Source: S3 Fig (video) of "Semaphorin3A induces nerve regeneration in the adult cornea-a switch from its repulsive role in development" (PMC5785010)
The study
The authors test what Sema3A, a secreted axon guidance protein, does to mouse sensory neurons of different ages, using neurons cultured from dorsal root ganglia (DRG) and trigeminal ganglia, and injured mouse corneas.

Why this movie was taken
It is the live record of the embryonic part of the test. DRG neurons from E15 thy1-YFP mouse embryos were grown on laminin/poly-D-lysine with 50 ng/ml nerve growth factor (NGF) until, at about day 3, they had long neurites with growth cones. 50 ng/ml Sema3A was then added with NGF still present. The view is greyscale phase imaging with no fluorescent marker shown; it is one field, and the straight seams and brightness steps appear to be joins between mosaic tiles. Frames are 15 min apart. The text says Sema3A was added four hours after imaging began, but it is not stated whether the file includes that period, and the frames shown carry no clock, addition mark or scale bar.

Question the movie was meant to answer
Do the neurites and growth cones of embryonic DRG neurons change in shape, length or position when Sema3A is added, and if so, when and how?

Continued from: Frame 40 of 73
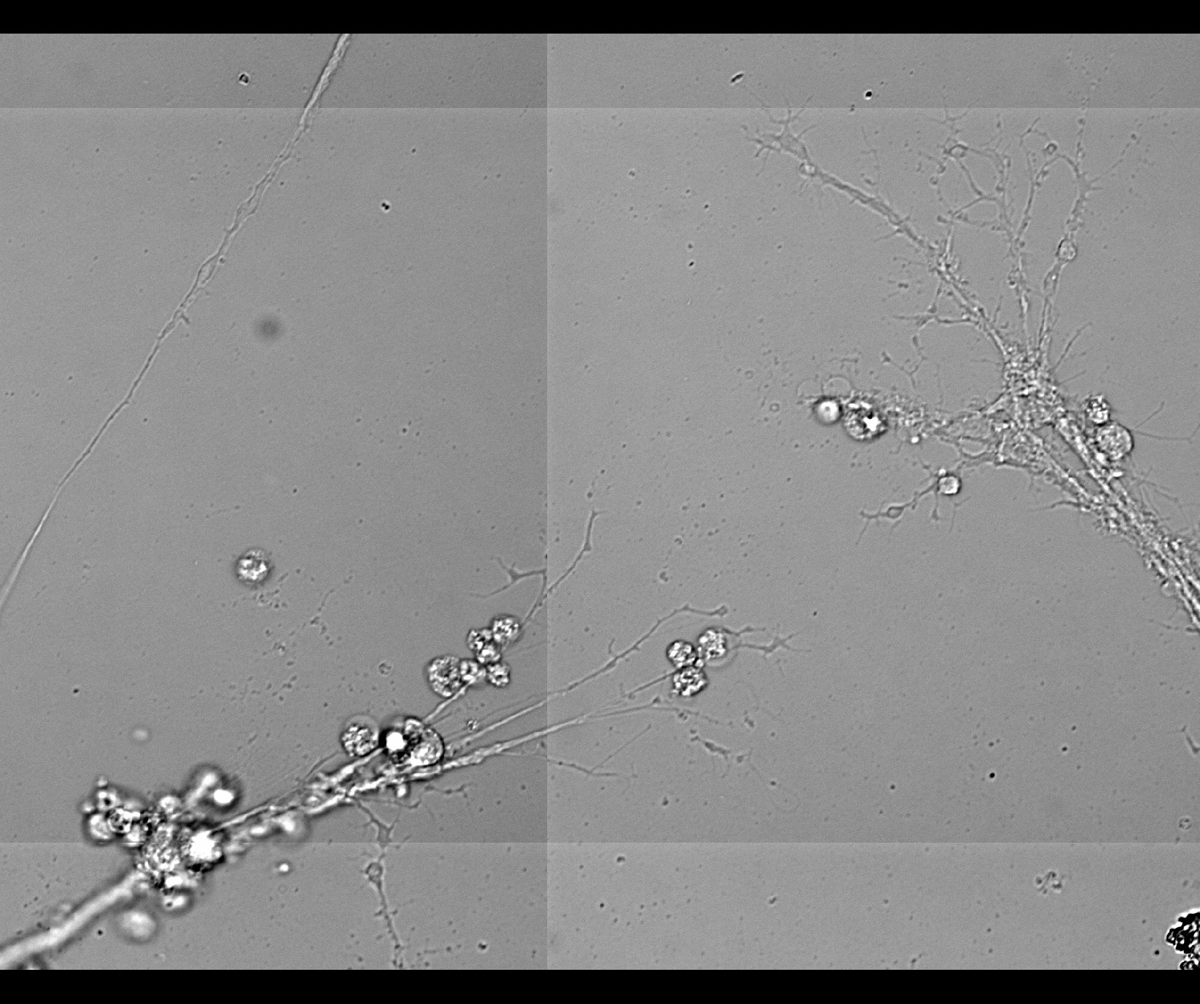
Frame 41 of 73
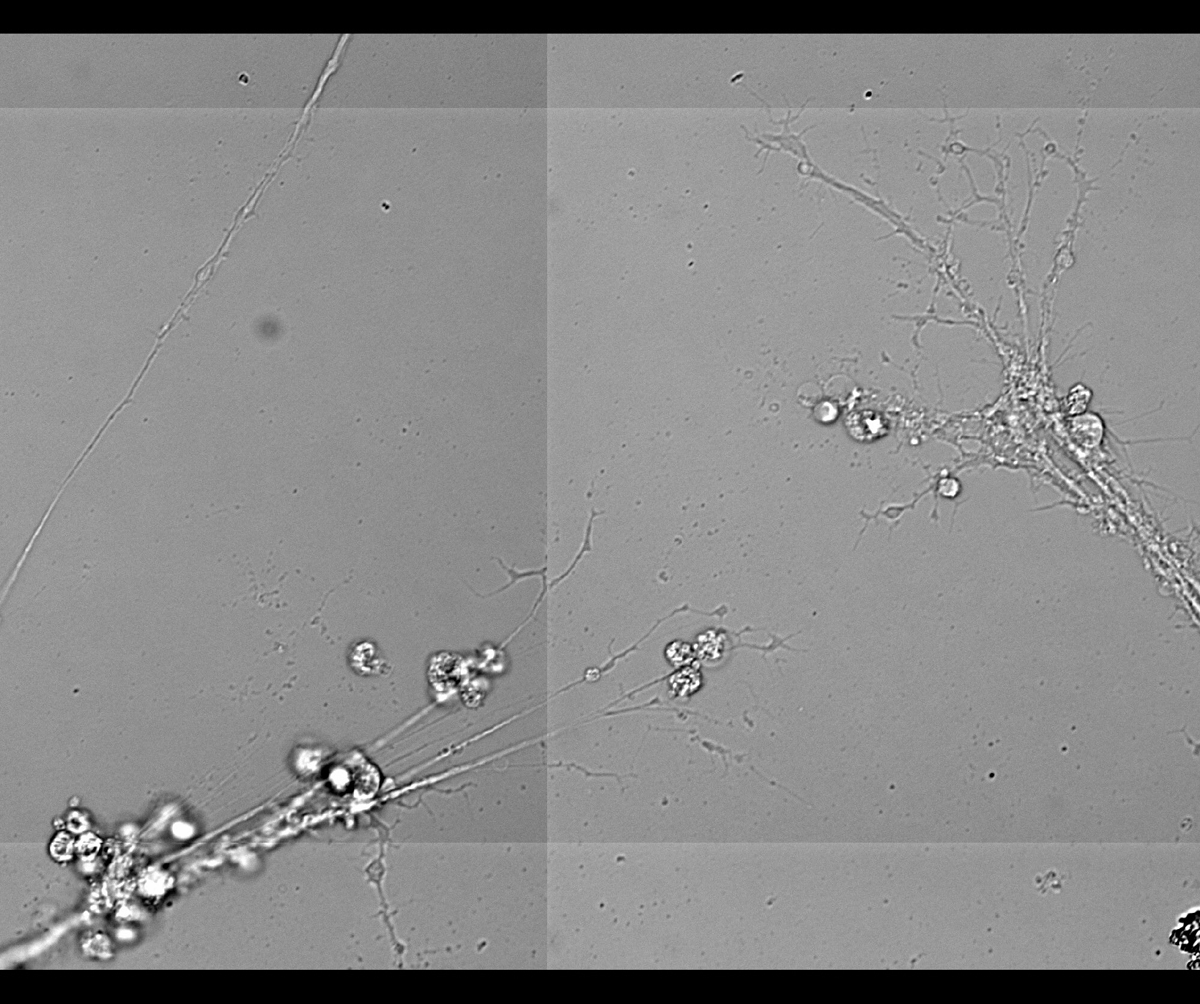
The lower axon bundle is now withdrawing largely as one unit. Its hub and bulky cell clump slide baseward by almost the same distance in 15 minutes, so the shaft between them barely shortens. Most of the shortening or pulling must therefore lie nearer the somata, out of view. Actomyosin contraction in the proximal axons is the likely source, and stored tension released as shaft adhesions fail could add speed.

The forward tips still grip, so the branches behind them pay out into longer, straighter threads. Fine parallel strands now lie alongside the shaft, either unzipped axons or retraction fibres. The downward neurite stays put as the hub slides back to its root, so it is held by its own adhesions.

A granular cell beside the side arbor's remains drifts against the retraction, so it is loose. The upper arbor's tips hold. If the baseline is included, this is about six hours into Sema3A.

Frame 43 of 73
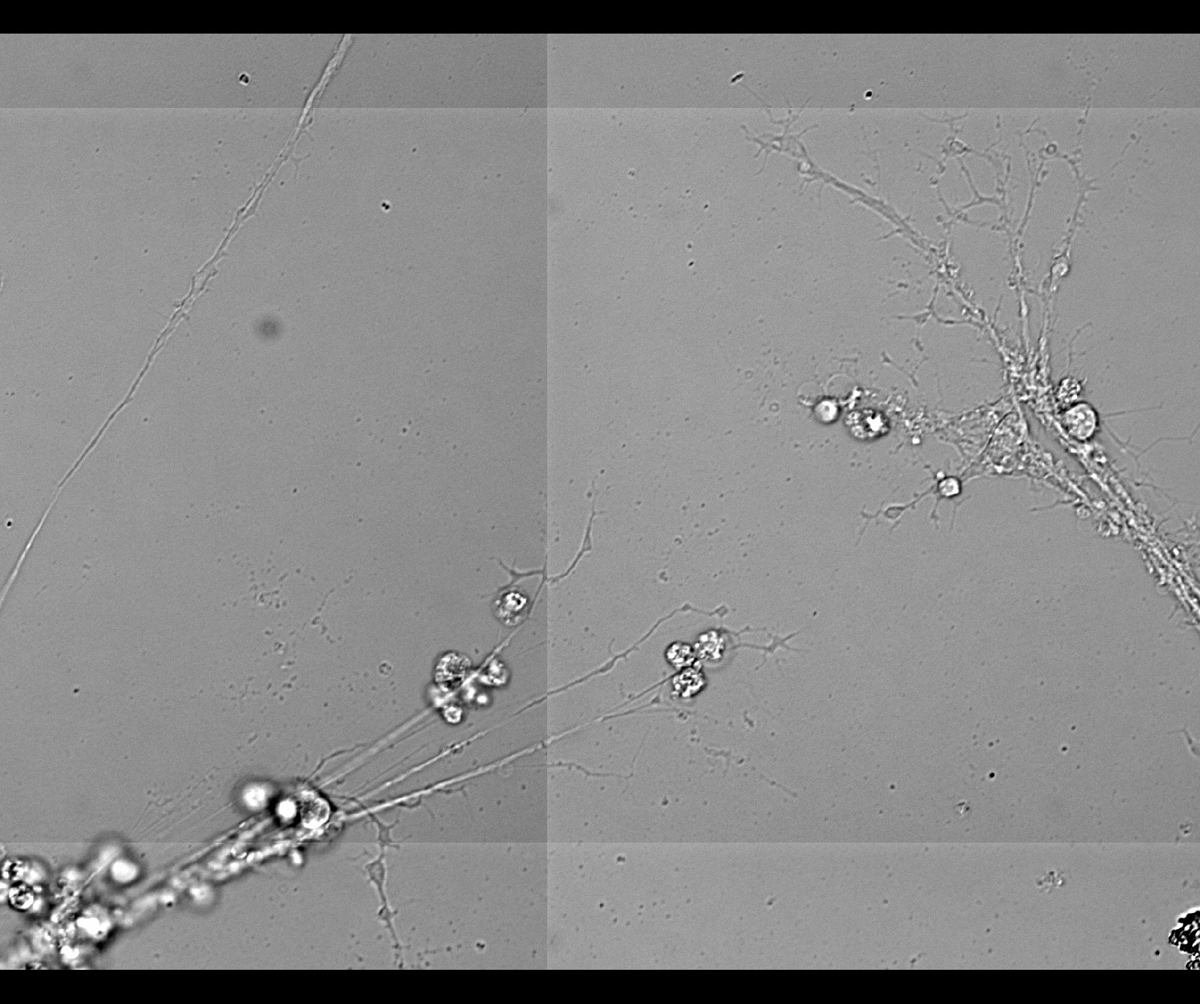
The lower axon bundle keeps withdrawing, but more slowly. The hub and clump slide baseward together in both steps, covering only about half as far in the second 15 minutes. Stored tension may be running down or the shaft may be meeting fresh adhesions. The forward tips still hold, so their branches stay taut. The downward neurite also keeps its place as the hub slides past its root, leaving a thin curved stem that bridges to the shaft. A wavy strand appears beside the hub's upper cable by the end; it could be a slack axon or a new sprout.

In the upper arbor, granular material clears from the fork and the gap between the two shafts extends toward it, while a cell in the crotch looks flatter. The cell has probably re-spread as the axons separated. Most surviving distal branches persist.

The long neurite stays continuous. Swellings and short side projections along it, built up over the previous hours, are only slightly more marked now, so it is slowly remodelling without losing its attachments. If the baseline is included, this is about 6.5 hours into Sema3A.

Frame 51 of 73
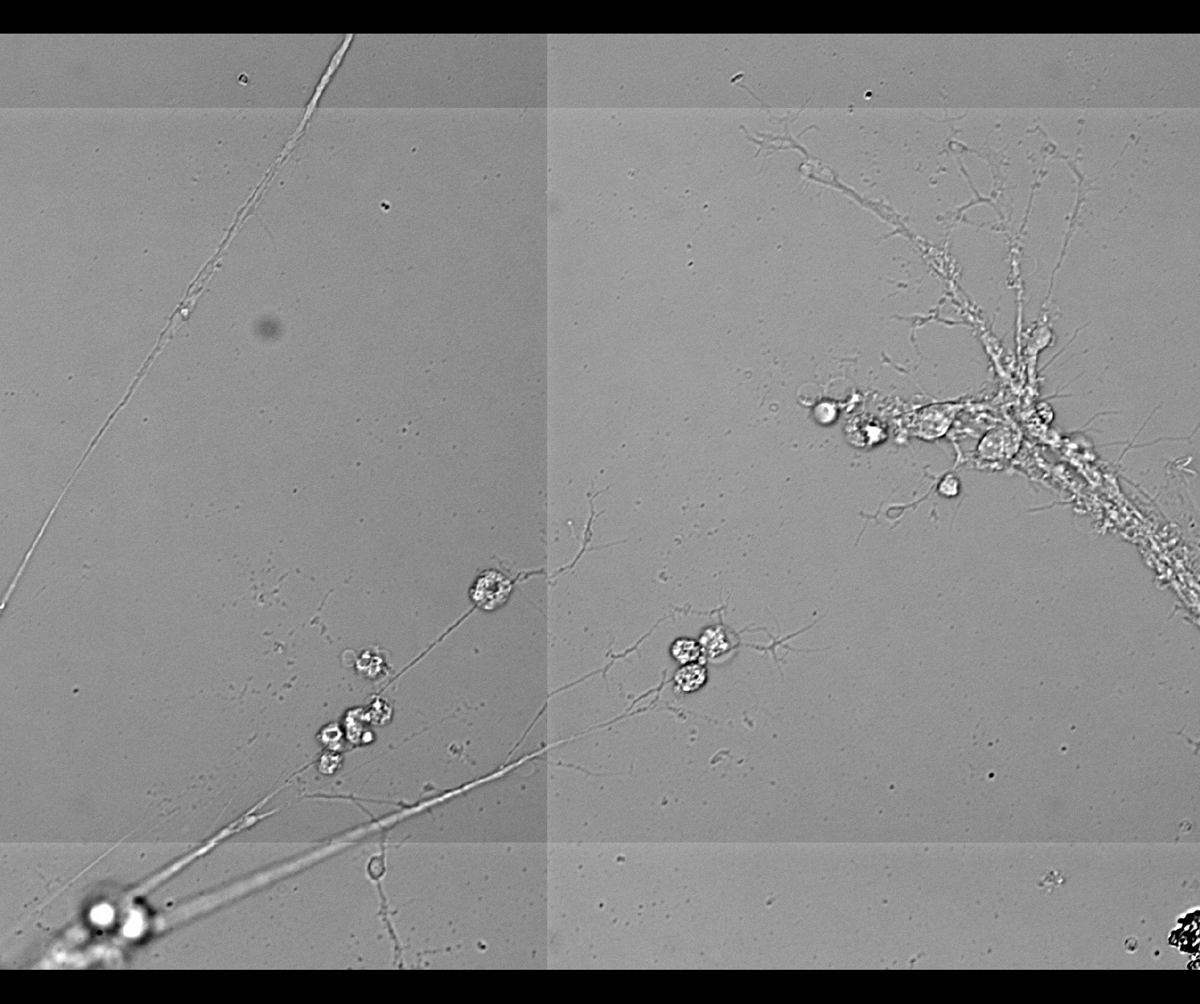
Lower-bundle retraction continues steadily for about 75 minutes, then slows to roughly a quarter of that pace, so the slowing I noted earlier was not yet the end. The bulky clump leaves the field and the hub follows it baseward, while most forward tips keep their grip. The branches paid out behind them zip together: separate strands merge into one thick, straight cable whose fork shifts toward the tips. As the hub withdraws, the strands meet at a narrower angle, which makes it easier for axon-axon adhesion to close the fork. In cultured olfactory axons higher tension favours unzipping and lower tension favours zipping (PMC5478281), so tension may also have eased. The downward neurite stays anchored, joined to the rest only by thin bridging strands. Nearby round cells move both ways, so they are at most loosely attached.

In the upper arbor, the gap between the shafts closes into one granular shaft, a cell on one branch slides baseward, and outer twigs thin or disappear. The long neurite keeps its uneven outline and puts out a thin side twig that lengthens, so part of it can still sprout.

If the baseline is included, this is about 8.5 hours into Sema3A. The late slowing could reflect balanced forces or exhausted contraction.

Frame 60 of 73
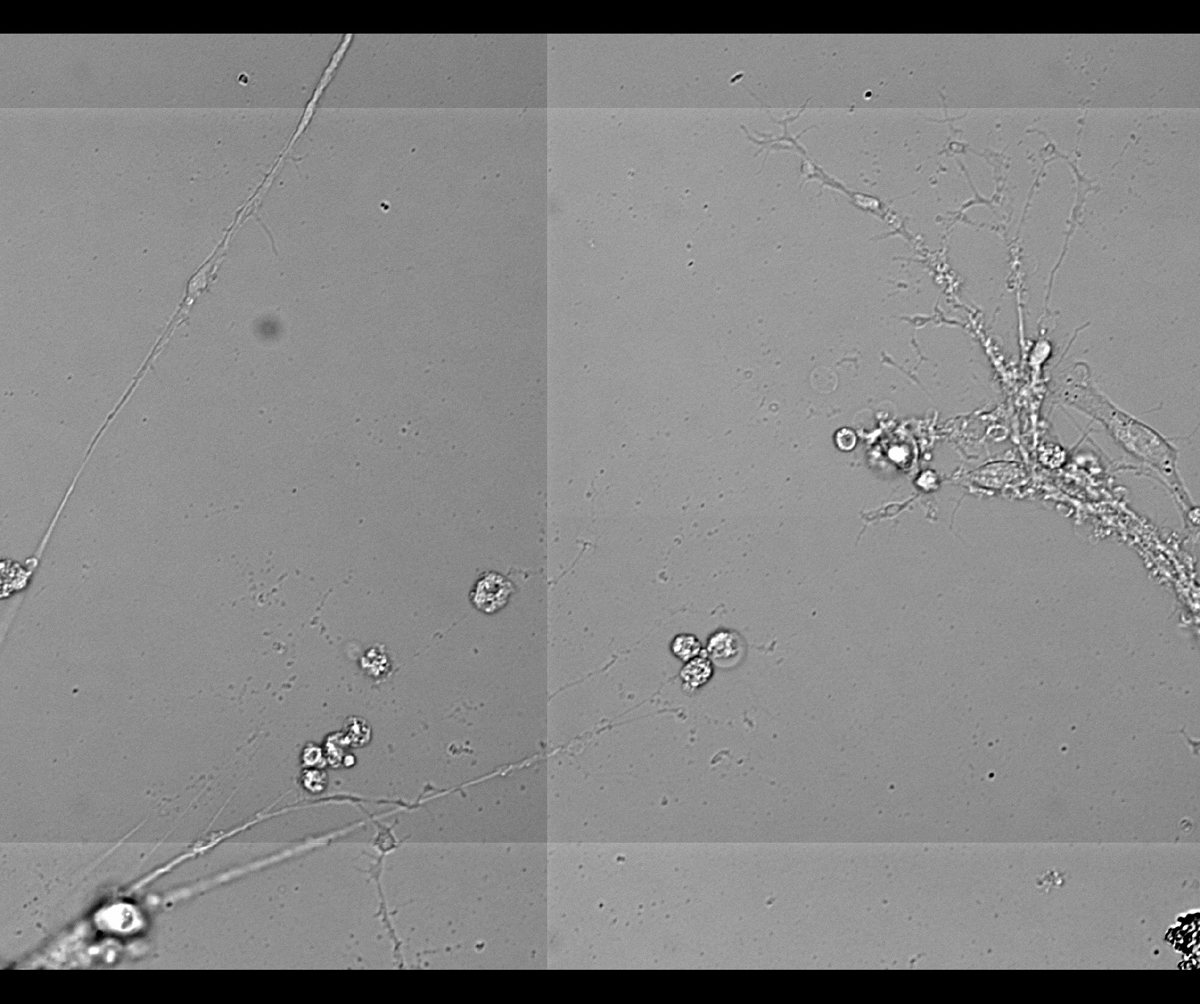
The lower bundle loses its distal anchors, and its retraction stalls. Within the first 15 minutes the forward growth cones at the three round cells, the branches behind them and the outer part of the main cable all thin or fragment together, after holding for hours. Over the same half hour the strand through the other round cells vanishes while those cells stay almost in place, so they were stuck to the substrate. The hub's remaining strand curves toward the bridge to the downward neurite, which probably takes over the load, and the main cable becomes a beaded thread. Such sudden, shared loss suggests axonal breakdown as much as adhesion failure. The hub springs slightly tipward midway, then slides back, ending with little net shift.

In the upper arbor, an oval cell travels out along the lower branch to the rounded cells at its end within about 45 minutes, and the branch behind is left thin and granular. A large, flattened spindle cell, probably glial or fibroblast-like, crawls alongside the shaft, arguing against general toxicity.

A granular clump enters along the long neurite, suggesting retraction or cell transport. If the baseline is included, this is nearly 11 hours into Sema3A: at this bundle, tip loss follows shaft shortening.

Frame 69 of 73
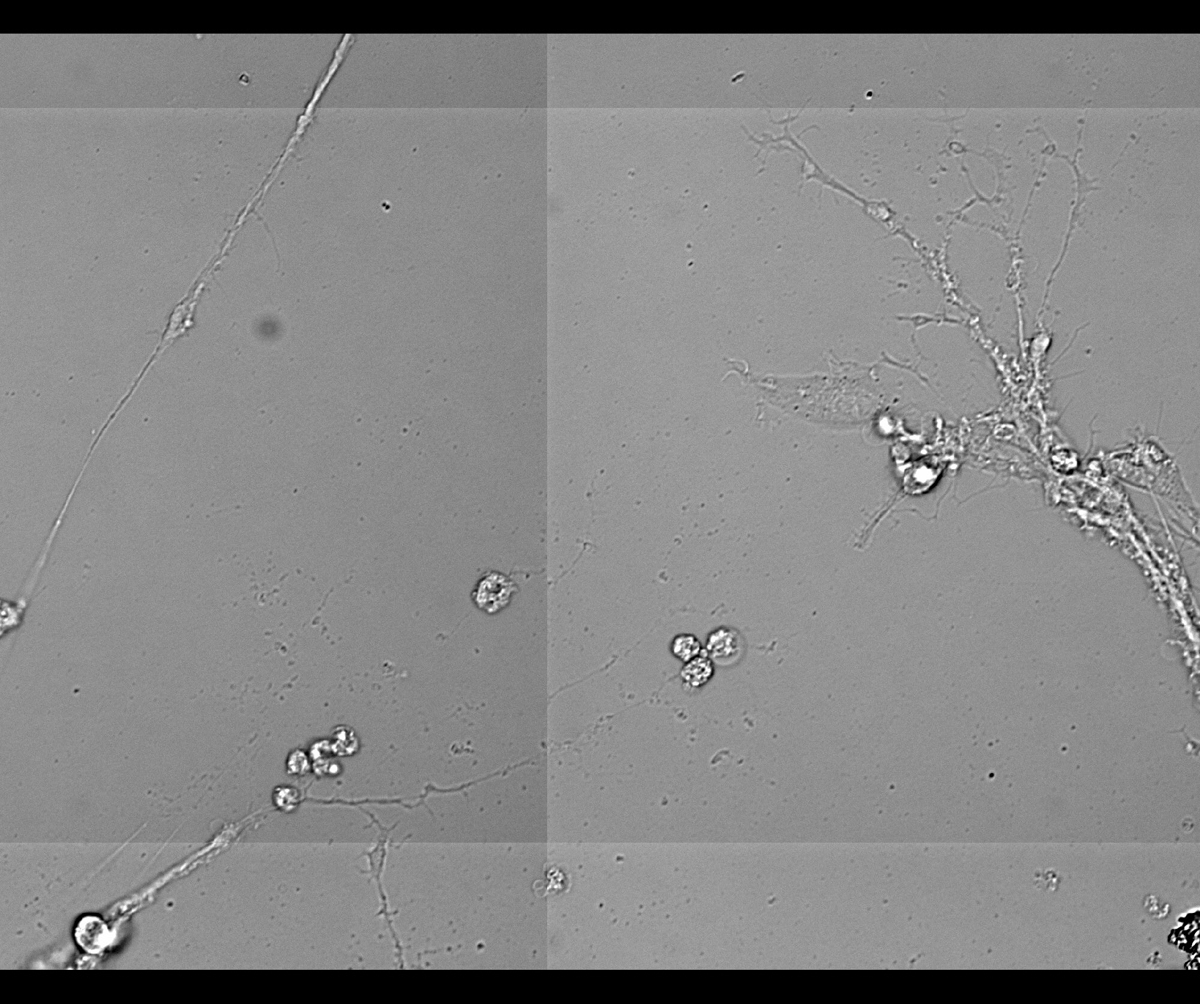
The axons keep shrinking back while the cells around them stay motile, so retraction here isn't simply general death. On the lower bundle, the failing main cable loses its link to its distal part within about 75 minutes. Its hub-side remnant folds onto the single strand to the bridge, which then bears the load, and the hub slips slightly baseward late on. The cable's beaded distal remains fade in place, suggesting breakdown more than withdrawal.

In the upper arbor, the shaft swings sideways and narrows within about 45 minutes, probably under tension between remaining anchors, while the broad outer growth cone stays spread. The spindle cell rounds up against this shaft, then flattens again after about 90 minutes. Division is possible, but I can't identify two daughters. An elongated cell travels outward along the lower branch, and a ruffling sheet beyond its end becomes a large flat cell, probably the same one, so that thin branch still supports traffic.

On the long neurite, the oval swelling and the clump shift along it, suggesting transport or shortening. If the baseline is included, this is about 13 hours into Sema3A.

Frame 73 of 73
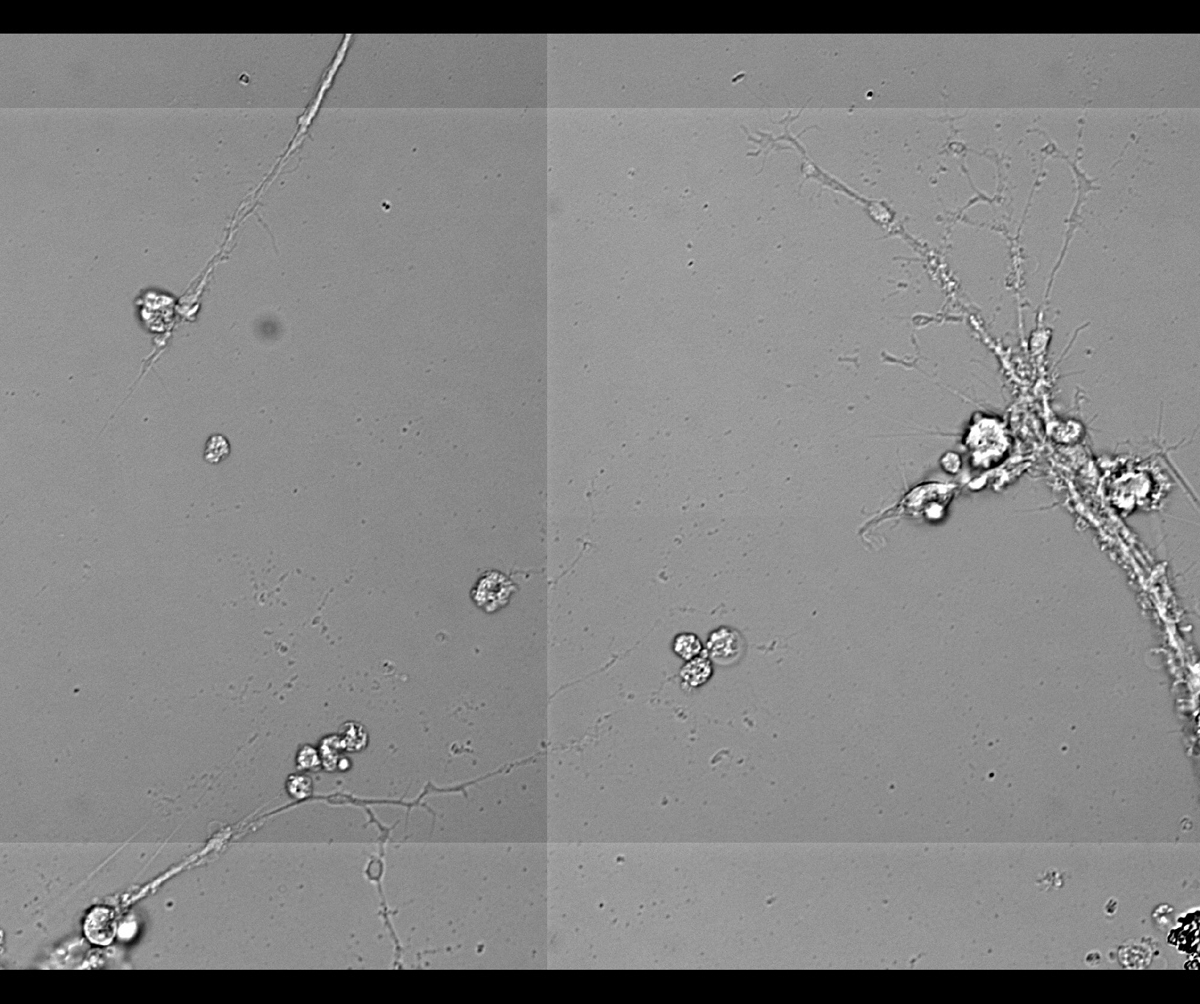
The long neurite finally gives way. It is continuous for the first 15 minutes, is parted 15 minutes later with the clump trailing on a slack thread, and after another 15 minutes the free end and clump have recoiled to where the oval swelling was. There it stops, leaving a thin tapered trail, while the neurite and side twig behind it hold place. Fast recoil followed by arrest suggests stored tension released by adhesion failure or breakage, then caught at a surviving anchor. Both ends lie out of view, so I can't say whether it failed on the soma or the tip side.

In the upper arbor, the large flat cell narrows, abruptly rounds into a knobby sphere trailing fine retraction fibres, and is pulled to the shaft; a second flat cell then rounds across from it. Contraction, mitotic rounding or early death are possible. The broad outer growth cone still grips with its filopodia.

The lower bundle is nearly stationary, held by its single strand. If the baseline is included, this is about 14 hours into Sema3A. The field shows scattered tip failures, shaft retraction and late anchor loss rather than one early general growth-cone collapse, but without a control the cause stays unproven.

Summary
Axon tips pull against laminin through actin-linked adhesions while actomyosin tension shortens the shafts, so axon position depends on which side gives way. For about the first 5 h the axon arbors stay nearly still, with spiky tips showing little net advance, while cells riding on the bundles tug locally and one apparently dies at about 4.5 h. At 5.25 and 5.75 h two outer tips of the upper arbor break into specks and beads. From about 6.25 h the lower bundle draws back while its own tips hold. The side arbor turns to beads at about 7.5 h. The lower bundle retracts fastest at around 9.5–10 h, unzipping into taut strands that later zip into a cable. Its forward growth cones fragment together at about 12.75 h and retraction stalls. The upper arbor thins, with its shaft swinging sideways by 17 h, but one broad growth cone keeps its filopodia to the end. The long neurite holds until about 17.5 h, then recoils partway. Tension and local axonal breakdown both contribute to the loss.

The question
Partly. The neurites change strongly in shape, length and position: they are nearly stable in frames 1–20, outer tips of one arbor fail at frames 22–24, the lower shaft retracts between frames 26 and 51, and anchors and branches are lost through frame 73. Growth cones show no early, general collapse: some fragment within 15 minutes, some hold for hours while their shafts shorten, and one never collapses. If filming began with the four-hour baseline, Sema3A arrived near frame 17, the first tips failed about 1.25–1.75 h later and shaft retraction began at about 2.25 h. That order resembles other NGF-fed embryonic DRG cultures, where Sema3A causes growth-cone withdrawal and then gradual retraction (PMC2217550), with about half of growth cones collapsing (PMC8217491). Nothing in the frames dates the addition. Without an addition mark or control field, the movie cannot show that Sema3A caused these changes.

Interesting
First, two kinds of loss coexist: outer tips of the upper arbor bead from the end inward, while the lower shaft shortens with its distal tips still anchored. Contraction along the axon and growth-cone failure may therefore be separable, or axons may differ in sensitivity. I am confident of the order, less so of the mechanism; cells spreading and contracting at the lower hub could add pull. Traction-force imaging, local Sema3A delivery in compartmented chambers and blebbistatin would test it.

Second, the side arbor stays continuous for over two hours after its cell apparently dies, then beads within about 15 minutes. This could be axon degeneration after loss of support, or the cell's own processes breaking up. I am moderately sure of the sequence, unsure of identity. Neuronal and glial labels, calcium imaging and SARM1-deficient neurons would help.

Third, the lower axons unzip, then rezip as they retract. In cultured olfactory axons adhesion favours zipping and tension favours unzipping (PMC5478281), so the rezipping may mean easing tension or a narrower angle between strands. I am fairly confident of the changes, though focus and lifting complicate them. Membrane-labelled axons, adhesion-blocking antibodies and controlled stretching could test this.

